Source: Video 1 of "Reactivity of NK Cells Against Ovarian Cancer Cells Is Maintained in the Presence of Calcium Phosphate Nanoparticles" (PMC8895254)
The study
The authors test in culture how calcium phosphate nanoparticles, possible drug carriers, affect human natural killer (NK) cells from healthy donors and their activity against ovarian cancer cells.

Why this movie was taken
It is live imaging of a coculture of SKOV3 ovarian cancer cells and NK cells (mixed 1:1) with nanoparticles added, probably a stored, unsonicated preparation. Green: tumour cells loaded with calcein-AM. Red: Cy5-labelled nanoparticles. NK cells carry no fluorescent label and are seen only in transmitted light (grey). Single panel, one field, 20x, one image every 4 min, 57 frames, about 3.8 h. No clock or scale bar in the frames; the particle coating is not stated.

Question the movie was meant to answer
How do NK cells behave towards the nanoparticles and the tumour cells when all three are together, and does this depend on the state of the nanoparticles?

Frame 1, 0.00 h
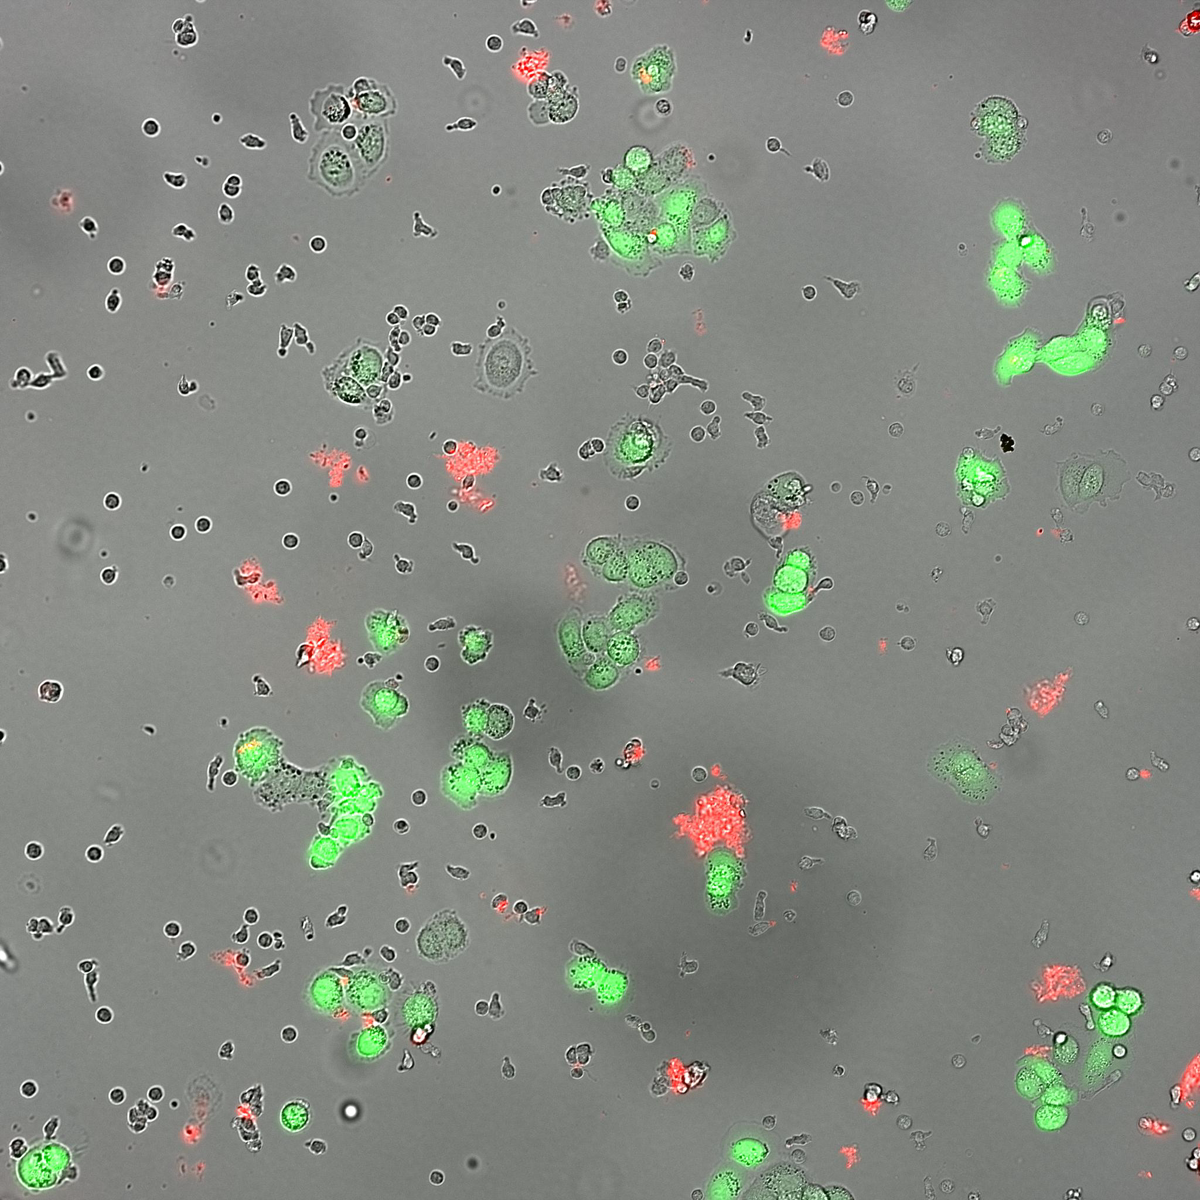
NK cells from a donor share this dish with SKOV3 ovarian cancer cells and aggregated calcium phosphate nanoparticles. NK cells normally crawl by actin-driven protrusion and test each surface with activating and inhibitory receptors. On a susceptible target they stop, build a synapse and release perforin and granzymes. Tumour cells trap calcein after their esterases cleave it, so a sudden loss of the dye would report a breached membrane; slow dimming could be leak or bleaching. The experiment asks whether particles divert NK cells, ride on them, or leave their hunting intact.

The NK cells are already active: many of these small unlabelled cells are elongated, with a broad front and a narrow tail, while others remain round. Several press against tumour islands, but contact alone does not show killing. Most SKOV3 cells, spread or rounded in small groups, retain calcein. A few spread cells are dim, from poor loading, leakage or earlier damage. At least one cell near the centre is already past saving: a granular, calcein-free body inside a swollen clear membrane, with a small clump on it and NK cells around, so some death preceded filming. Cy5 particles form ragged clumps, some as large as a tumour cell. The largest abuts a calcein-bright tumour cell, and smaller clumps touch NK cells. Whether NK cells sought these clumps or the particles simply settled there is still open.

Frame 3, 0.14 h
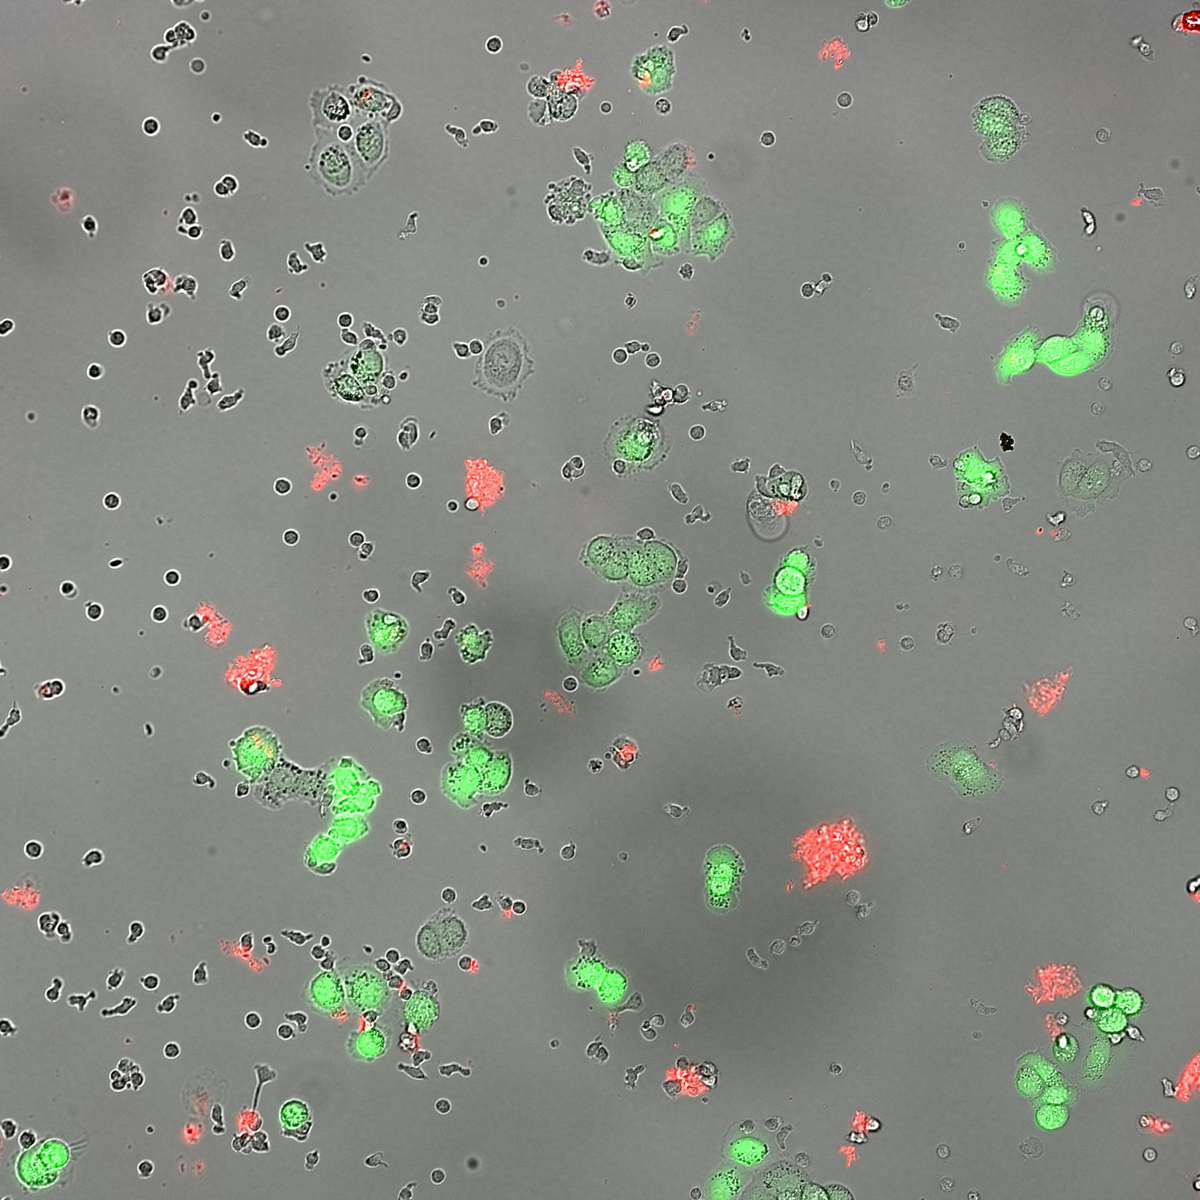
NK cells are probably hauling some of the nanoparticle clumps around. The largest clump left its calcein-bright tumour cell within the first four minutes, travelling farther than its own width, then changed direction and moved a shorter way. An NK cell lay at its edge midway. Two clumps beside the tumour cells at left shifted the same way with NK cells attached, while several others stayed put. This mix of directions and stationary clumps argues against uniform drift of the field. Near the lower tumour cells, an NK cell extends a long thin process from a small clump, suggesting firm adhesion under tension.

The likely mechanism is actin-driven crawling with the clump stuck to the NK surface. However, one small clump moved far with no visible cell attached, so local flow or loose settling may contribute. The tumour cell freed from the largest clump keeps its calcein, and no SKOV3 cell clearly loses dye: these brief contacts have not visibly breached a tumour membrane.

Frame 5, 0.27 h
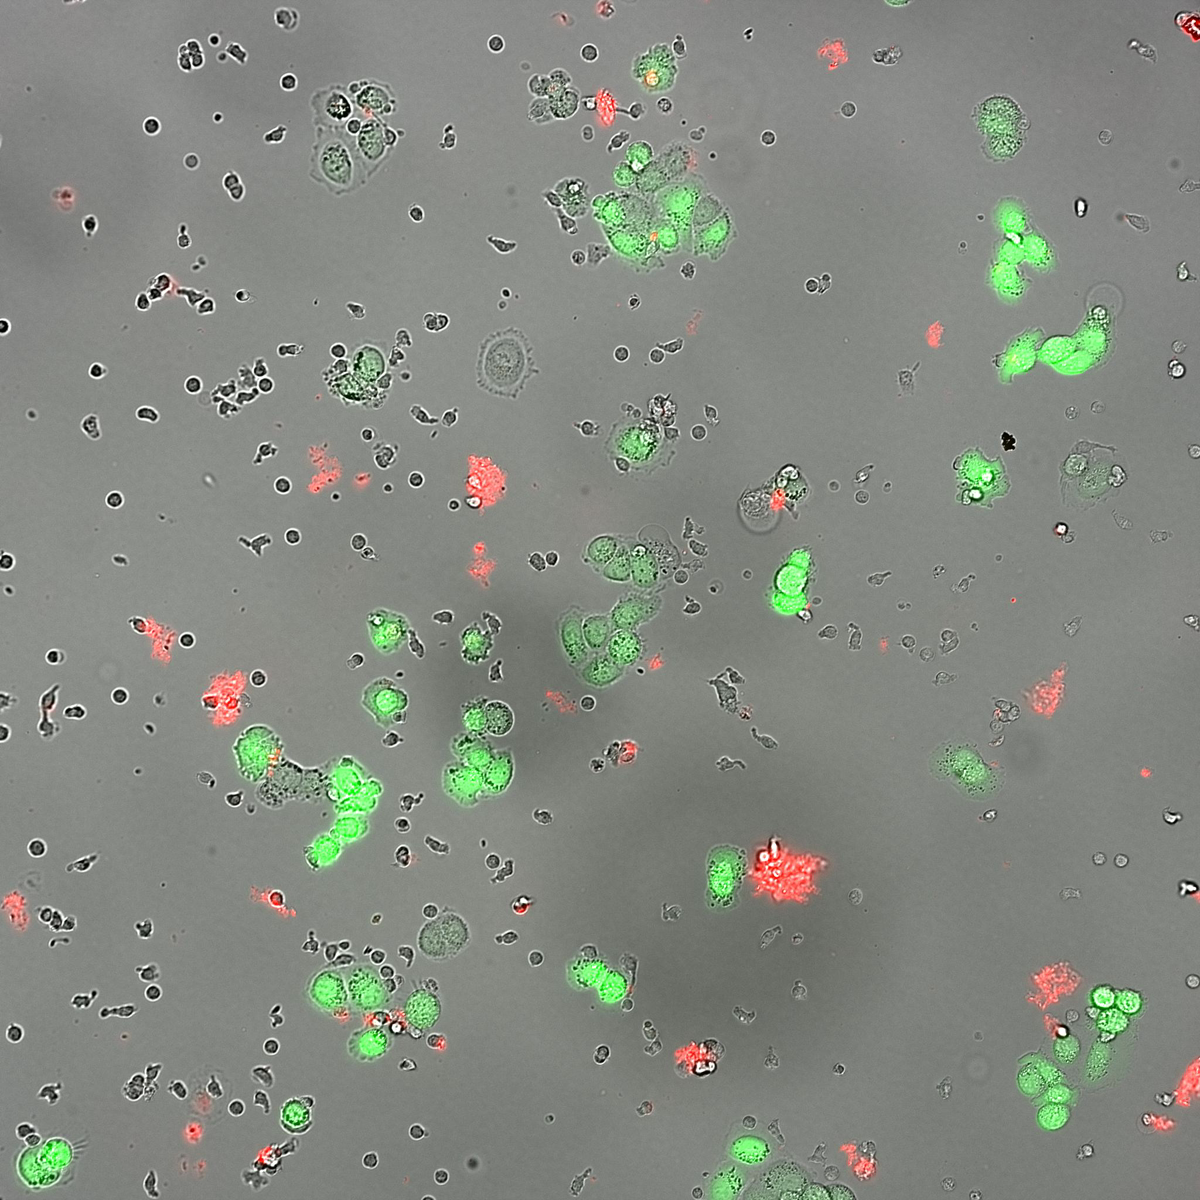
NK cells crawl while attached to the aggregates and drag several of them. A clump left of the tumour cells moves away with an NK cell at its leading edge, and another leaves a cluster of round cells near the top with an NK cell beyond it, joined by a thin process. The largest clump barely moves for four minutes, then covers about three NK-cell widths in the next four, back to a calcein-bright tumour cell, with NK cells on its near side. That is a plausible crawling speed. Several clumps without visible NK cells stay put, which supports active hauling, though one new small clump probably floated in.

Killing appears to go on in parallel. In the central island, an SKOV3 cell touched by NK cells loses much of its calcein while a clear bleb balloons from it, consistent with perforin damage and osmotic swelling. No large clump touches it. The tumour cell beside the largest clump keeps its dye.

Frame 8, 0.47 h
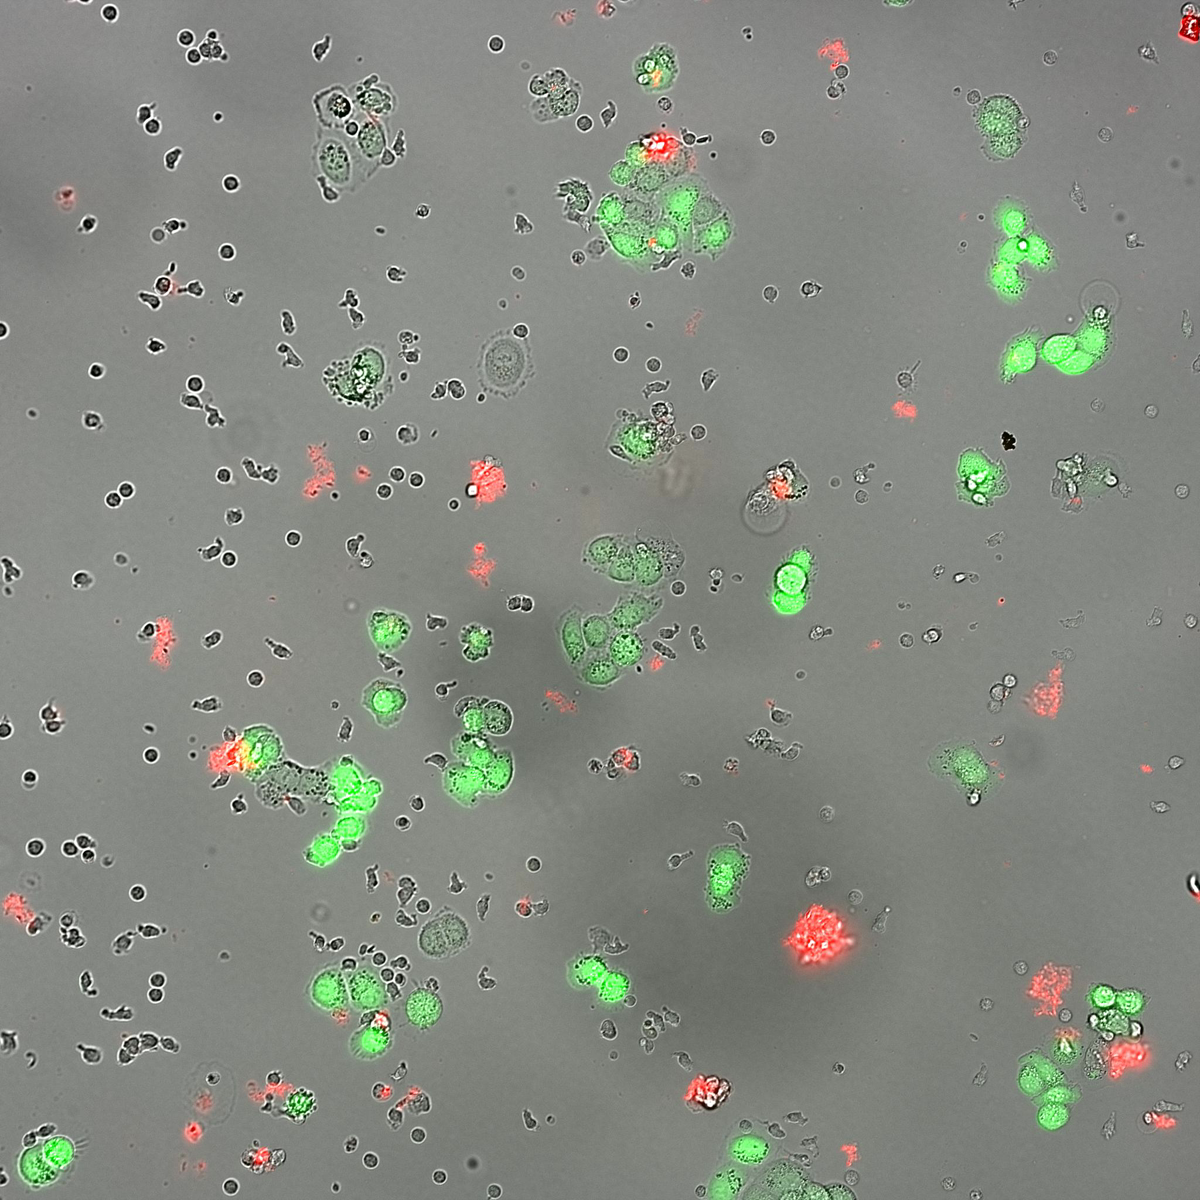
NK cells keep killing while aggregates move among them, and tumour death does not track particle contact. In the lower-right group, an elongated SKOV3 cell beside NK cells loses most of its calcein and turns granular by 0.41 h, before the incoming large clump reaches it. One member of the adjacent bright trio dims next, with NK cells pressed against it, while its two neighbours stay bright. Such loss from single cells fits local perforin damage better than bleaching. In the central island, the earlier bleb is still attached but has become almost contrastless, probably because its contents have mixed with the medium through a leaky membrane; its cell stays dim. Death takes another form near the lower-left corner: NK cells wrap a small isolated SKOV3 cell, and by 0.41 h its surface breaks into beads while it still holds dye, which resembles apoptosis.

The largest clump rests until 0.34 h, then leaves its still-bright tumour cell at about two to three NK-cell widths per four minutes. An NK cell sits at its trailing edge at 0.41 h, but none is clear at the edge at 0.47 h, so pushing, a hidden carrier or loose rolling are all possible. Two other clumps move onto tumour islands, the left one alongside an NK cell; its target still holds dye.

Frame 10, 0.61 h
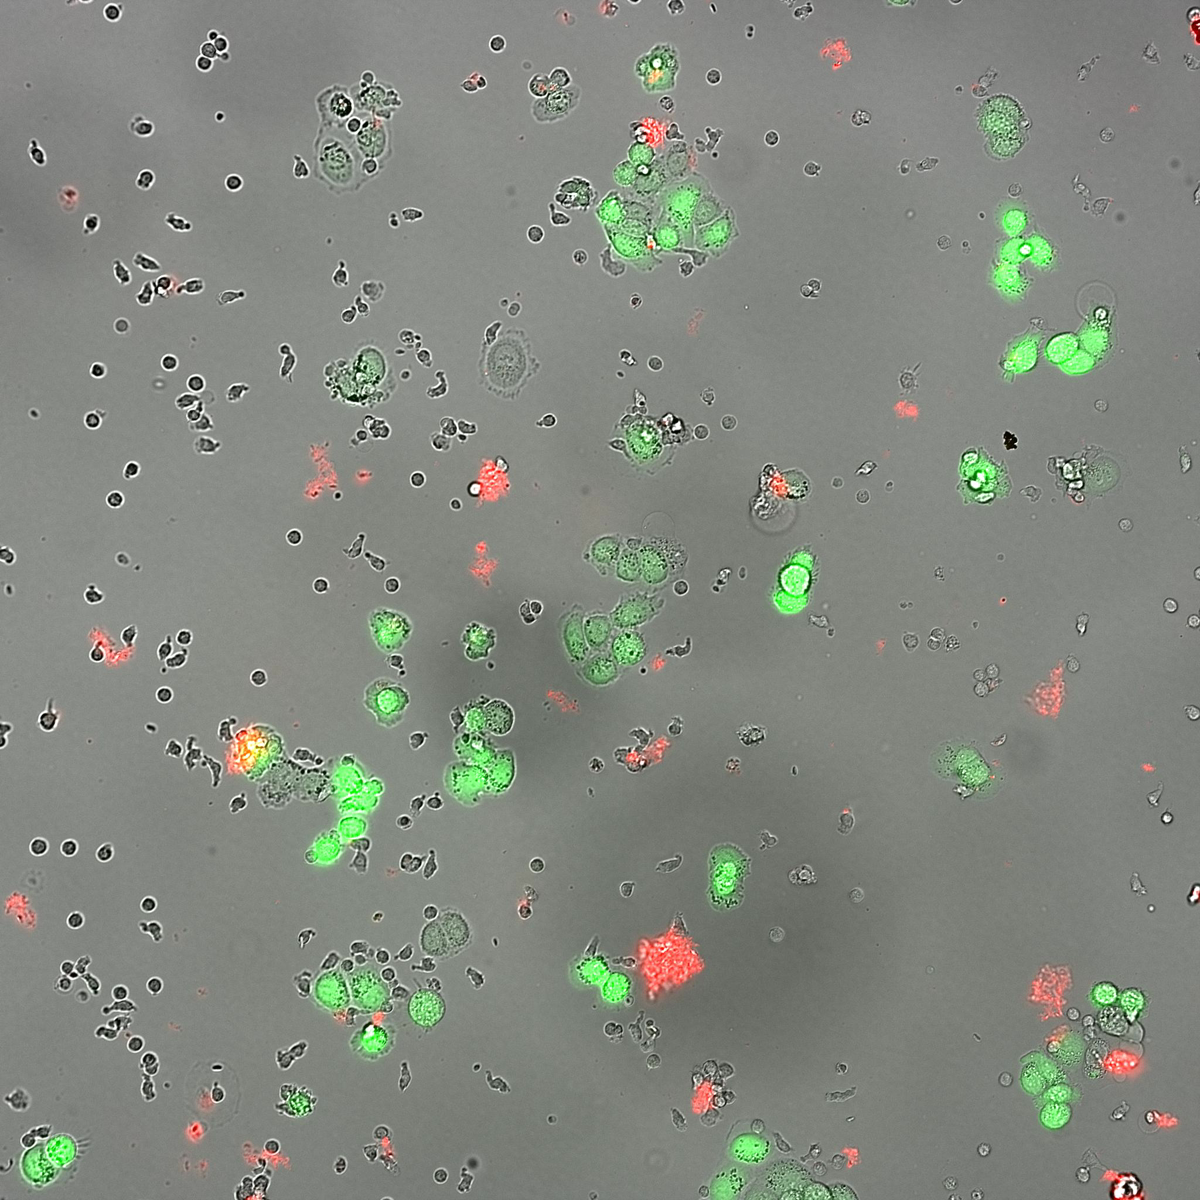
NK cells continue to kill single tumour cells while aggregates are moved between targets. In the lower-right trio, the SKOV3 cell that had begun to dim loses almost all its calcein by 0.61 h, and a clear bleb balloons beside it. Its two neighbours stay bright, which again fits perforin-type membrane damage from the NK cells touching it, followed by osmotic swelling.

The largest clump speeds up, covering roughly four then six NK-cell widths per four minutes, and stops beside a calcein-bright pair. Stationary neighbours argue against general flow. A tapered NK cell now grips its edge, and a rounded body lies within it at 0.54 h, so a partly hidden carrier is plausible, though fast for one lymphocyte.

At left, a smaller clump travels with NK cells touching it; another settles over a tumour cell while NK cells gather alongside. That tumour cell and the bright pair still hold calcein, so particle contact alone has not visibly breached them.

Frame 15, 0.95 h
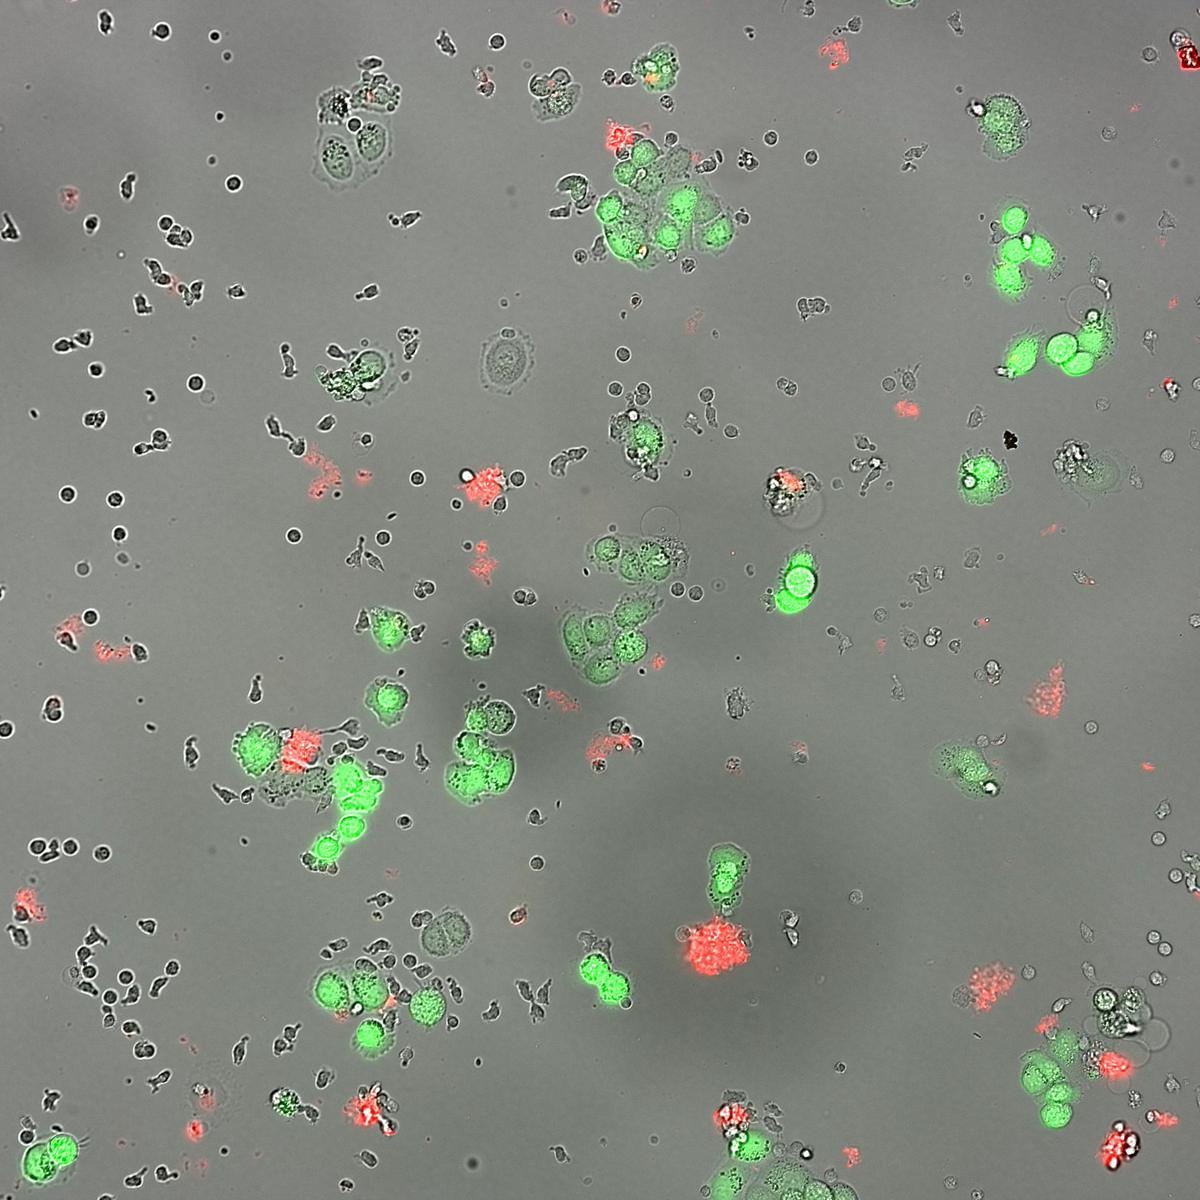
NK cells appear to finish off the lower-right trio: both SKOV3 cells that were still bright lose their calcein within four minutes, by 0.68 h, and a large clear bleb later stands out there. Sudden loss confined to these cells means breached membranes, not bleaching. NK attack remains the best explanation, but the frames cannot tell one NK cell killing serially from several acting together.

Tumour cells tolerate the particles. The largest clump overlaps one of its calcein-bright pair from 0.68 h, eases off by 0.88 h, then moves to a spread SKOV3 cell; both cells in the pair keep their dye. The left clump slides off its tumour cell, uncovering it still bright, while an NK cell stretches a thin process from the clump's far side, suggesting traction.

Hauling looks active elsewhere too. A loose aggregate near the centre changes shape with NK cells attached, probably pulled by them. At lower right, a clump resting until 0.88 h shifts several NK-cell widths with an NK cell at its leading edge.

